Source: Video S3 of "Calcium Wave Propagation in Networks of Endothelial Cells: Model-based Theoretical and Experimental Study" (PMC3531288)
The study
The authors grow human umbilical vein endothelial cells (HUVEC, ATCC CRL-1730) on plasma-patterned polystyrene dishes, in lines about one cell wide (20–30 µm channels). They poke chosen cells mechanically, film calcium, and compare the results with a reaction-diffusion model to ask whether the layout of a cell network affects signalling between cells.

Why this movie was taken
It films a "T" structure, three branches meeting at a junction where cells form a cluster. One cell, in the lower branch at the edge of the junction, is poked with a syringe needle brought in from the side (the probe at the right). Cells are loaded with the calcium dye Fluo-3AM (green, brighter when cytosolic calcium rises). The first frame is a grey phase-contrast view showing cell outlines; the last is green fluorescence. The paper states one image every 1.2 s; the movie has 31 frames, with no printed clock or scale bar. Imaging was at 37°C in HBSS without calcium or magnesium.

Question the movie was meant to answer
After one cell is poked, does calcium change in other cells, and if so, where in the structure and when?

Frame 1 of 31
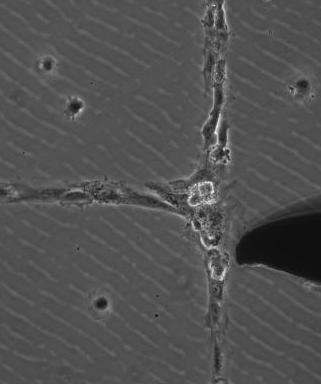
Endothelial cells (HUVEC) form a T-shaped network here. Elongated cells line up end to end, one or two abreast, along three branches that meet in a crowded junction, where several cells are rounded, bright-edged and partly piled up. The surrounding plastic is nearly bare apart from a few isolated round bodies, probably loose or poorly attached cells, so any signal relayed by contact has to travel along the branches.

In endothelium generally, poking a cell activates phospholipase C, and the resulting IP3 opens receptors on the endoplasmic reticulum that release stored calcium. Neighbours can be recruited by IP3 or calcium passing through connexin gap junctions, or by released ATP acting on their purinergic receptors. Because the bath has no added calcium, a sustained rise fed by influx is unlikely. Responses should depend mainly on internal stores, although a torn membrane could also let Fluo-3 leak out. The experiment asks whether the junction, where each cell may have more neighbours, changes how the signal spreads.

For now the network appears unstimulated. The needle tip sits just beside the rounded cells at the top of the lower branch, without clear contact or deformation. Phase contrast shows cell shape and apparent contacts, but not resting calcium or whether the gap junctions are open.

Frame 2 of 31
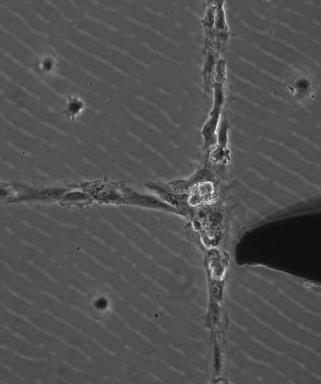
The network stays at rest over this interval. Cells in all three branches and the rounded cells at the junction keep the same outlines and apparent contacts, and the needle tip has not advanced, so the cell at the top of the lower branch is not visibly indented. If the frames are the stated 1.2 s apart, stillness is expected, because endothelial cells normally migrate and remodel their contacts over minutes to hours.

The lack of retraction or blebbing argues against gross mechanical damage so far, but says nothing about calcium: store release can happen within seconds without changing cell shape, and phase contrast would miss it. This view therefore gives a stable map of the cells, against which the Fluo-3 signal can later be placed.

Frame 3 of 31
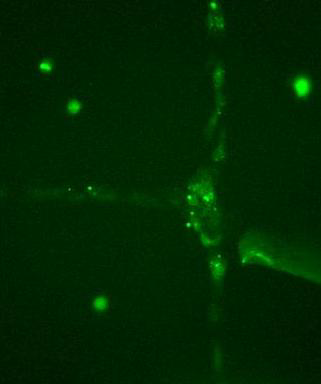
The network now reports calcium for the first time, and it looks like a resting state: Fluo-3 is dim in the cells of all three branches, and the needle still stands clear of the rounded target cell. The change from the last frame is a switch from phase contrast to fluorescence, so the brightness is a baseline rather than a response.

The junction cells and the target cell are brighter than the flat branch cells, probably because rounded, overlapping cells put more dye in the light path; higher resting calcium is possible, but a non-ratiometric dye cannot separate the two. Bright specks within cells probably mark dye trapped in organelles such as lysosomes or mitochondria. The isolated round bodies shine brightest, consistent with compact or unhealthy cells holding much dye or failing to keep calcium low. They kept enough dye to argue against empty debris. A real response must therefore be judged as each cell's rise above its own baseline.

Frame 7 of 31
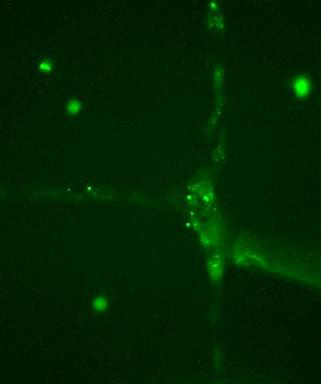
The mechanical stimulus has now been delivered, and the first calcium response appears in two places at once: the poked cell and the junction's lower end. The cells hold their baseline until the needle reaches the side of the target cell in frame 6. By frame 7 the tip has drawn back slightly. Fluo-3 has risen about 1.8-fold at the target's end nearest the junction and only about 1.2-fold at its far end, while the previously dim cytoplasm of the adjoining junction cell has already risen about 2.5-fold.

In calcium-free bath, a rise within about one frame interval (1.2 s) fits release from internal stores, with IP3 the usual trigger. The junction cell leads the target rather than following it, which is hard to explain by relay alone. The needle probably also pressed or tugged a thin, overlapping edge of that cell, although very fast relay is not excluded, so the stimulus may not have been confined to one cell. The signal's retention within cell outlines argues against major dye leakage.

The upper junction and the branches beyond show no clear rise, and the isolated bodies stay steady, so this is a local response rather than an illumination change.

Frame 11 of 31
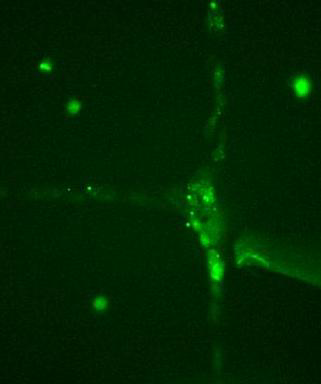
Calcium release sweeps through the poked cell after the needle has left, and starts to climb through the junction. The target's end near the contact is already about three times baseline in frame 8, while its far end climbs through frames 8 and 9 to just over twice baseline by frame 11. A rise that outlasts contact and crosses the cell in a few seconds fits continuing store release, probably amplified by calcium acting back on IP3 receptors, better than a shape change under the probe. Retained dye argues against a large membrane tear.

The dim stretch just below brightens about fourfold in frames 8–9, in step with the target's far end. It could therefore be the target's own thin extension, or a neighbour coupled to it with almost no delay. The next stretch down begins to rise only in frames 10–11, 5–6 s after contact, so it is a better candidate for a relayed response.

The lower junction stays high. The signal reaches the middle of the junction in frame 8, and an upper junction cell steps up by about a fifth in frame 11. That stepwise order fits relay from cell to cell, through gap junctions or ATP. The wedge of cytoplasm where the side branch joins the junction also brightens slightly from frame 10. The rest of the side branch, the upper branch and the far lower branch remain near baseline.

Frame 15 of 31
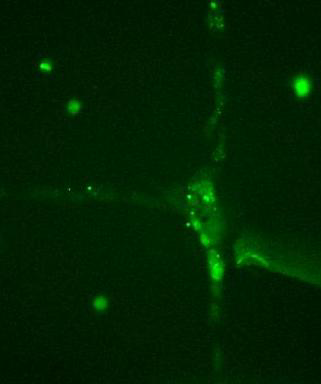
The calcium response is settling into the cells further from the poked one, in two directions, while the first responders begin to recover. The upper junction holds the step it made in frame 11, and its top edge rises further in frame 15. Down the lower branch, the stretch beyond the first responding segment keeps climbing and levels off at about twice baseline by frames 14–15, 10–11 s after contact if frames are 1.2 s apart. The stretch beside the target has been steady since frame 9, so glare from it cannot explain this later climb.

A delay that grows with distance fits relay between cells, with IP3 or calcium crossing gap junctions and triggering fresh store release, better than direct pressing by the needle, which stays clear. Diffusing ATP could also produce this order; the isolated bodies' lack of any rise does not exclude it, since they may be unable to respond.

The target is past its peak: its far end has lost roughly a sixth of its rise since frame 11, and the lower junction is also easing. Non-responding cells and bodies have dimmed by about 8–15% since the start, so part of that fall is probably dye bleaching, but the target falls faster than this and calcium pumps are probably beginning to outpace release. The wedge where the side branch meets the junction stays about 40–50% above baseline; the side branch beyond it and the upper branch show no clear rise.

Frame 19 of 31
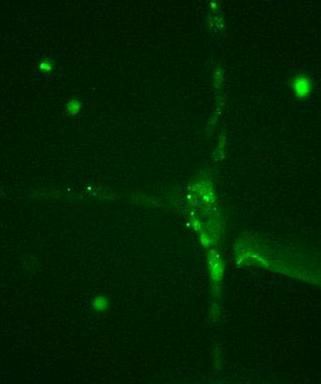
The response now reaches beyond the junction into the other two branches, about 15 s after contact at 1.2 s per frame. In the side branch, the stretch nearest the junction gains a faint but distinct cytoplasmic Fluo-3 signal over frames 17–19, approaching twice its own baseline. In the upper branch, an elongated process near the junction fills in abruptly in frame 19, also to nearly twice baseline; one frame makes this provisional. The granular, rounded part between that process and the junction does not rise. It may be a separate, unresponsive cell, or an organelle-filled end with little cytoplasm to report calcium. Cells farther out stay near baseline. The lag fits relay through the junction cells, each adding some store release; diffusing ATP remains possible, and would not need the granular part to respond.

The older responders are recovering. Even allowing for the slow dimming of non-responding cells, the target's far end has lost about two-fifths of its rise and the lower junction about a third, so pumps are outpacing release there. The second stretch of the lower branch stays raised while the one beside the target has dimmed slightly.

A faint, unfocused body far from the network is not a responder: it drifts steadily into view, probably a floating dye-loaded cell. Its motion shows that the bath flows, which could skew any ATP spread.

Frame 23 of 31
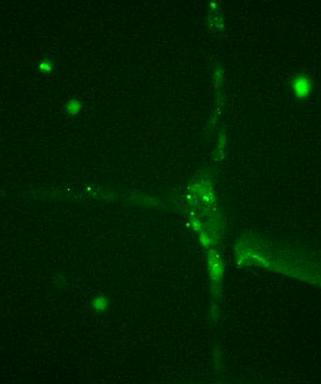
The network is shifting from recruiting new cells to recovering in the oldest responders, about 20 s after contact at 1.2 s per frame. The upper branch's response proves real: the elongated process climbs further in frames 20–21 to more than twice its baseline, then holds. The side-branch stretch nearest the junction does the same, reaching somewhat over twice baseline by frames 20–21 and then levelling off. Both are dim in absolute terms, but as multiples of their own baselines they match the peak at the target's far end, so these cells are probably releasing their own stores rather than receiving a diluted leak of calcium.

Cells farther out on both branches show no clear response yet; the relay has either stalled there, perhaps because too little IP3 or ATP arrives to trigger release, or needs longer to pass on.

The poked cell keeps losing signal, with its far end down to about half of its peak rise while its outline stays sharp. The isolated bodies have also dimmed, by about an eighth, and non-responding branch cells by about a fifth, so bleaching contributes, but the target falls faster and calcium clearance is the better main explanation. With no calcium in the bath, its stores probably cannot be fully topped up to prolong the response. The lower junction stays raised, the upper junction is sinking back toward baseline, and the second stretch of the lower branch starts to fade.

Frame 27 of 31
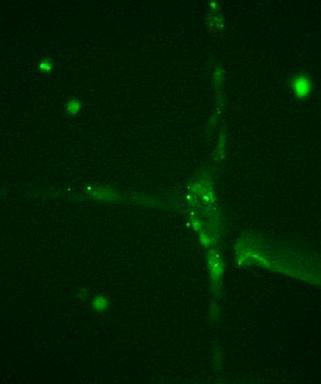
The signal now recruits a second cell out along the side branch. That cell stays at baseline through frame 25, then its cytoplasm fills with Fluo-3 signal over frames 26 and 27, about 24–25 s after contact at 1.2 s per frame. The relay past the junction was therefore slow rather than stalled in this branch, taking roughly 8–10 s to pass from the first side-branch cell to the next.

The new responder rises to nearly three times its own baseline within two frames, while the first cell, which is just starting to ease, reached only a little over twice its own. Calcium simply diffusing down the line should weaken with distance, so this fits the newly recruited cell releasing its own stores, triggered by IP3 or calcium through gap junctions, or by ATP. The floating cell drifts toward the lower branch, partly against the side-branch signal's direction, so flow probably did not carry ATP outward along that branch, though flow near the surface may differ.

The target and junction cells keep dimming slowly, and the upper branch shows no new recruitment: its responding process stays about twice baseline and the cells beyond it remain flat.

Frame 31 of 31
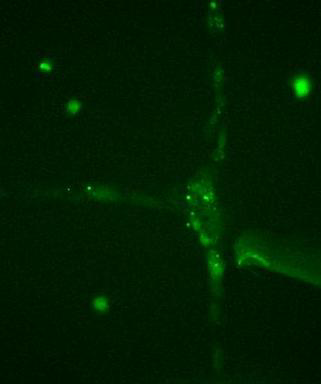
The network is now mainly recovering, with calcium clearance outpacing release and no clear new recruitment by about 30 s after contact at 1.2 s per frame. The second side-branch cell levels off by frame 28 and then eases slightly, while the first side-branch cell and the stretches below the target fade further. Part of the late dimming is not calcium: isolated bodies have lost about a sixth of their signal since the start, and branch cells that never responded nearly a third, most simply through dye bleaching. Judged against that decline, the upper junction is back near baseline and the target's far end is only about 1.3–1.5 times baseline. The target's near end, the stretch just below it, the lower junction and the responding upper-branch process still hold roughly two to three times baseline. Calcium is probably being pumped back into the endoplasmic reticulum or out of the cell, where the calcium-free bath cannot return it.

Overall, poking at the junction's edge raised calcium through the junction and into all three branches, with onsets generally later farther away. That favours cell-to-cell relay, but without blocking gap junctions or ATP receptors the carrier remains unresolved. The movie ends before full recovery, so later recruitment cannot be excluded.

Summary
HUVEC form a connected T-shaped network, with thin branches meeting in a crowded junction. At rest, Fluo-3 is dim in the branches and brighter in the rounded cells (frame 3). The needle touches the target in frame 6; times below are counted from contact at 1.2 s per frame. By about 1 s (frame 7) calcium rises in the target and, more strongly, in the lower junction cell beside it. It fills the target's far end and the stretch just below by 2–4 s (frames 8–9). The next lower stretch starts at about 5 s (frame 10) and levels off by 10 s, and the upper junction steps up at 6 s (frame 11). The nearest side-branch and upper-branch responders follow by about 15 s (frame 19), each reaching over twice baseline by 18 s, and a second side-branch cell at 24–25 s (frames 26–27). By 30 s most responders are dimming; the upper junction is back near baseline, while the lower junction and the target's near end are not.

With little external calcium, the likely source is store release, renewed in successive cells and then reversed by calcium pumps. IP3 is the usual trigger, although in poked astrocytes the first peak in the touched cell needed neither IP3 nor external calcium (PMC5640625). The movie does not show what carries the signal between cells.

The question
Yes: calcium changes in other cells, and the movie answers where and when fairly clearly. The signal enters the junction and the adjacent lower branch first (frames 7–15), then the near ends of the side and upper branches (frames 17–21), and finally a second side-branch cell (frames 26–31). The far lower and outer upper branches show no response.

The answer is partial. The lower junction cell leads the target, so the needle probably pressed it too. Cell borders are uncertain in fluorescence, the movie ends before full recovery, and non-responding cells lose nearly a third of their signal, probably by bleaching, so late falls overstate calcium recovery. In the study's single-chain movie, cells fire one after another along most of the line and fade within several frames; here spread is slower and patchier and responses last longer. One example of each cannot show that layout is the cause.

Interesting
First, the second side-branch cell responds 8–10 s after its neighbour and rises more relative to its own baseline. This suggests a slow triggering step followed by that cell's own store release. I am confident of the delay, less so of the calcium levels. Apyrase to destroy ATP, or connexin knockdown, would test it; common gap-junction drugs also block IP3-evoked release in endothelium (PMC9328419), and in intact arteries IP3 signals pass between touching cells without gap junctions (PMC12243451).

Second, in the upper branch an elongated process responds abruptly while the granular part between it and the junction stays flat, and no further cell follows. The granular part may be unresponsive or mostly organelles, or the signal may have bypassed it by a thin contact or by ATP. Confidence in the cause is low. Membrane labelling, dye transfer and longer repeats would help.

Third, recovery is uneven within and beside the poked cell. Its far end loses well over half of its rise by 30 s, while its near end and the stretch just below stay two to three times baseline. Two overlapping cells, prolonged release or slow clearance at the contact site could explain this. A ratiometric dye, EGTA and calcium-pump inhibitors could separate these.

